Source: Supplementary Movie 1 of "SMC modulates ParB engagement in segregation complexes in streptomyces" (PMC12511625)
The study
The authors label the chromosome segregation protein ParB in the filamentous, spore-forming bacterium Streptomyces venezuelae. ParB binds DNA at parS sites near the replication origin. They ask how ParB complexes behave during development and whether the condensin SMC affects them.

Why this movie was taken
It is part of the basic description of ParB during sporulation, in a strain with SMC present (KP011: parB deleted, ParB-HaloTag made from an inducible promoter, FtsZ-YPet added). Red is ParB-HaloTag with a fluorescent HaloTag ligand; yellow is FtsZ-YPet, a cell division protein that marks Z-rings; grey is phase contrast. It is a single overlaid panel of hyphae growing in a microfluidic chamber at 30 °C. The printed clock runs from -60 to 210 min over 19 frames, so about 15 min apart; in the matching figure, time 0 is when the sporogenic hypha stops growing. A scale bar is drawn, but its length is not stated for the movie.

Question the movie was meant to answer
How do the number, position and brightness of the ParB and FtsZ signals in a sporogenic hypha change over time, and how do the two relate?

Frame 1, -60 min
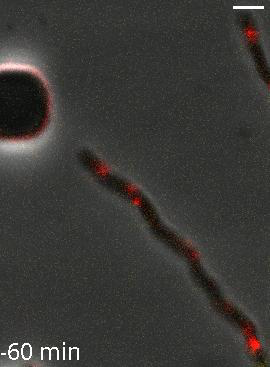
A Streptomyces hypha is one long cell compartment holding many chromosome copies, and it extends only at its tip. From other work, ParB loads at parS sites near each origin and spreads into a large nucleoprotein complex, which ParA helps to position and from which SMC is recruited to compact the chromosome. When a hypha commits to sporulation, growth stops, FtsZ assembles a ladder of rings, and septa divide the filament into spores that usually carry one chromosome each. The experiment follows both proteins in one living hypha, asking when origins become ordered relative to the division sites.

This hypha is still in its growth phase, by the clock's definition an hour before arrest. Its chromosomes are not yet arrayed for division: ParB-HaloTag forms a few foci of unequal brightness and irregular spacing, over a weaker haze along the filament. One complex lies just behind the tip, consistent with the tip-associated origin described in growing vegetative hyphae of a related species [PMC5157956]. Blurred or paired foci may be several neighbouring or recently replicated origins, so a focus need not equal one chromosome. FtsZ-YPet shows only a trace at the visible base; ahead of it the filament has no rings and no visible constrictions, so sporulation division has not begun. The glow around the chamber pillar is not cellular ParB.

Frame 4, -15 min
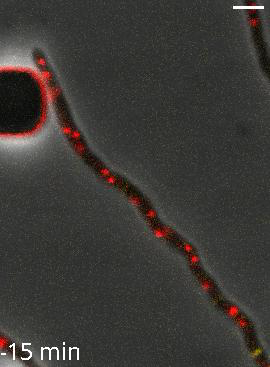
The hypha is still growing, and its chromosome number is probably rising faster than its length. The tip has advanced past the pillar, in steps that shorten as arrest approaches, while the older filament stays put, as expected for polar growth. ParB-HaloTag now marks about sixteen compact complexes instead of about seven, while the visible filament is only about 1.4 times longer. The stretch that already existed at -60 min also gains foci, so the rise is not just from added length. Replication making new origins, each loading ParB at parS, would explain this, and close pairs could be recently separated sisters. Sharper focus, neighbouring chromosomes or stronger ParB assembly could contribute too.

A complex still trails the tip, though it was fainter partway through. Spacing remains uneven, so origins are not yet arrayed one per future spore.

FtsZ-YPet forms one band near the visible base, fixed there since -45 min. It is probably a cross-wall or the basal septum bounding the sporogenic compartment, not the sporulation ladder.

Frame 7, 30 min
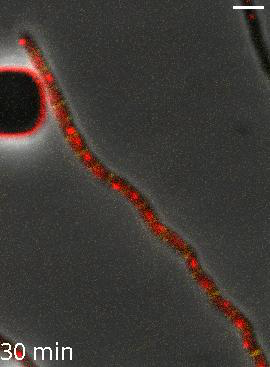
The hypha is switching from extension to preparing for division, and its origins and division sites are falling into order together. Its tip slows sharply around 0 min, with only small advances afterwards, while no septal constriction appears. ParB complexes now occupy much of the previously empty filament. Their number changes little, at roughly fourteen to nineteen, which fits replication ending near growth arrest as reported in this species [PMC8410768]. Their spacing becomes clearly more even by 15 min, with its relative variation falling from about 0.45 to under 0.3, and a close pair midway toward the tip seems to separate. Origin segregation, probably ParA-assisted, would explain this, although 15-min sampling leaves focus identities uncertain.

ParB-HaloTag also rises between the foci, blurring some by 30 min. The neighbouring hypha does not brighten, so this is not a general exposure change. It could be unbound protein, ParB on DNA away from parS, or unresolved origins; because the promoter is inducible, it need not reflect native parB control.

FtsZ-YPet accumulates as haze and one faint band toward the base at 0 min, then as weak bands along the hypha at 15 min. By 30 min about eighteen bands form a dim but fairly even ladder, and almost every interval between neighbouring bands holds one ParB focus. The two patterns emerge within the same 15-30 min, so this sampling cannot say whether origins or rings lead, or whether one places the other.

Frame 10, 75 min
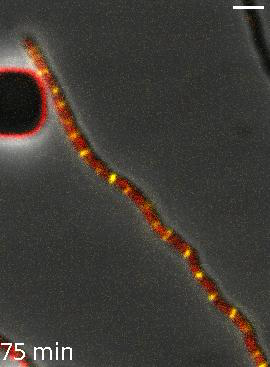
The hypha has stopped extending and is building its division machinery at the sites already marked. The dim FtsZ-YPet ladder strengthens in place: about eighteen bands keep their positions from 30 min through 75 min, while total FtsZ-YPet roughly doubles and many bands tighten from cross-bars into compact structures. FtsZ filaments are probably coalescing into Z-rings, aided by higher FtsZ levels; in other work, developmental ftsZ induction, SepF-like membrane anchors and ring-stabilising dynamin-like proteins support this step [PMC8748795]. Maturation is asynchronous: a midway band, faintly present at 30 min, is now the brightest, while others weaken or remain dim. No clear constriction accompanies them.

Meanwhile ParB complexes lose contrast. At 45 min most intervals between bands still hold one blurred ParB focus, so ordered origins and early rings do coexist for a while. The tip focus disappears by 45 min, and by 75 min the difference between foci and the surrounding signal is about half that at 30 min, leaving ParB-HaloTag mostly filling the segments between Z-rings. ParB may be partly dispersed, or more unbound protein may hide the complexes; overlaid FtsZ-YPet also makes them harder to see. The layout fits one origin region per future spore, with rings assembling in the gaps.

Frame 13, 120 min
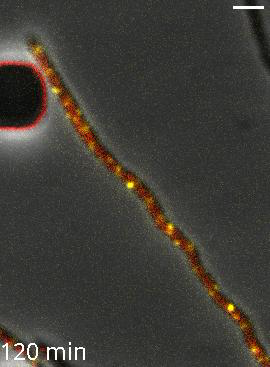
The ladder is maturing unevenly, with FtsZ building up in some rings while others fade. The midway FtsZ-YPet band that was brightest at 75 min dims by 105 min, while its neighbour toward the base becomes bright by 90 min and stays bright through 120 min. A ring farther toward the base also brightens, and one nearer the base persists, shrinking from a short bar to a compact spot. Some rings between these last two fade, but many in the tip half are as bright as before, and the hypha's total FtsZ-YPet does not fall, so this is redistribution among sites more than a general loss. Shrinking spots fit rings narrowing as septal wall grows inward; a fading ring could have closed or disassembled without finishing. No clear indentations show, but in other S. venezuelae hyphae spores separate about an hour after the rings vanish [PMC4852455], so their absence does not rule out septation.

ParB-HaloTag stays diffuse and weakens by about a fifth, without a recognisable focus in each interval. Dye stuck to the chamber pillar fades by a similar fraction, so bleaching may account for the loss.

The tip draws back because the filament itself shortens: its rings come about 3% closer together from end to end while its bends begin to straighten. Growth has clearly ended; a fall in turgor or relaxation of the wall could cause the shortening, but that is a guess.

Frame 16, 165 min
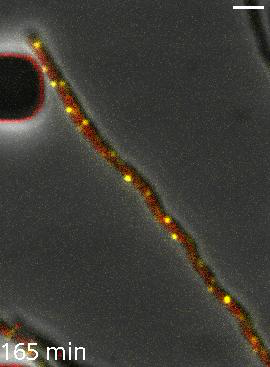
FtsZ is concentrating in fewer compact structures, so ring remodelling is still under way. Many weak FtsZ-YPet bands fade, about halving the number of strong ladder sites by 165 min, while total signal falls only modestly and mostly after 150 min. Discrete spots sharpen in the tip half, which lags the base, including the ring nearest the tip. Three bright spots persist throughout: one midway, one about halfway from it to the base, and one near the base. Another near the base brightens at 150 min and is dim by 165 min.

From 150 min one site near the tip shows a spot on each side of the filament, as expected for a ring seen edge-on and still wide. Other bright spots sit at one edge, so they may be partial rings or remnants beside septa. Simple closure of every ring does not explain this: renewed brightening and off-centre spots fit uneven assembly or disassembly at least as well.

ParB-HaloTag stays diffuse and dims further, without clear complexes between the spots. The dye on the pillar fades nearly as much, so bleaching probably contributes. With no clear constrictions or extension, completed division remains unproven.

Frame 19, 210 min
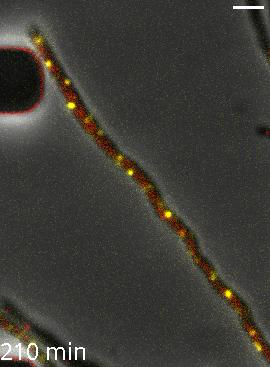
FtsZ structures are still being rearranged one by one, with no uniform closure along the hypha. Four bright FtsZ-YPet spots persist: one in the tip half, one midway, one about halfway from there to the base, and one near the base. A weaker spot just basal to the third lasts through 195 min but is dim by 210 min. Near the tip, the paired spots slip apart along the hypha by up to about half a ring interval and remain until 195 min, then only one is clear as a site closer to the tip brightens. That slippage and unequal loss make my edge-on ring reading less certain: they could be an oblique ring breaking up, or separate remnants. In other S. venezuelae strains with unstable Z-rings, septa can start from one side and stall [PMC8748795], which would also leave FtsZ at one edge.

ParB-HaloTag stays dim and slightly patchy, but no regular row of complexes returns. The patches could reflect chromosomes gathering between division sites, though noise and FtsZ overlap prevent that conclusion.

The tip still does not advance, the filament shortens slightly more, and no clear constrictions or separate spores appear. That is later than the roughly 150 min from arrest to spore separation reported elsewhere [PMC4852455], so this hypha is slow or impaired. Here, ParB foci multiplied before the FtsZ ladder, became evenly spaced as it appeared, then lost contrast as it matured; completed septation remains unproven.

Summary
A sporulating Streptomyces hypha must distribute many chromosomes before dividing into spores. From other work, ParB complexes at parS mark origins, ParA helps space them, SMC compacts the chromosomes, and a ladder of FtsZ rings directs septation. At -60 min this growing hypha held about seven irregular ParB foci. By -15 min it held about sixteen, some of them new in older filament, probably through replication and sister separation. Extension slowed sharply around 0 min. By 15-30 min the foci were evenly spaced and a dim ladder of about eighteen FtsZ-YPet bands appeared between them, while diffuse ParB-HaloTag rose. The bands strengthened in place to 75 min as ParB complexes lost contrast. From 90 to 210 min FtsZ-YPet redistributed among sites with little overall loss, leaving several compact, often off-centre spots; the filament shortened by about 5%. ParB stayed diffuse and dimmed, partly through bleaching. No constriction or separate spores appeared, so completed septation is unproven.

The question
Mostly answered for this hypha. ParB foci increase from about seven to sixteen before arrest (-60 to -15 min), become evenly spaced by 15-30 min, then lose contrast by 75 min. FtsZ goes from one basal band to faint bands (15 min), a dim ladder of about eighteen (30 min), the same bands sharpened (60 to 75 min), then uneven brightness with fewer strong sites (165 to 210 min). ParB multiplication precedes the ladder, but even spacing and the ladder appear together at this sampling. Along the whole hypha, foci and bands alternate: at 30 min, 17 of 18 intervals hold one focus, and most still do at 45 min. This supports rings forming between origin regions, one per future spore, but a focus need not be one origin and the earliest bands are weak. It is one hypha, signals are overlaid, and SMC's role is untested.

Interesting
1. The tip ParB focus remains through 30 min and is gone by 45 min, after extension slows. The origin may be released from the tip machinery, or its complex may disassemble. Loss of the focus is clear; its cause is uncertain. Imaging ParB with an independent origin tag and a polarity marker such as DivIVA would separate these.

2. Diffuse ParB-HaloTag rises around arrest and foci fade as the ladder matures. In the companion movie of the native-promoter strain (Supplementary Movie 2), ParB signal also rises and clear foci fade by about 90-120 min, before stained septa appear, so the inducible promoter is probably not the whole cause. ParB may leave parS, or excess protein may mask the complexes; confidence in either is low. Separate channels, total-protein measurements and ParB ChIP-seq over time would help.

3. Some FtsZ spots persist for over two hours, longer than the average of about 84 min reported for normal S. venezuelae Z-rings [PMC4852455], and several lie off-centre without visible constriction. They may be partial rings, stalled division or remnants beside finished septa. Long-lived FtsZ spots also occur in the study's companion FtsZ movie (Supplementary Movie 4), so ParB-HaloTag is not needed for them. Cell-wall and membrane dyes, faster z-stacks, longer imaging and a lower-light control would distinguish these.

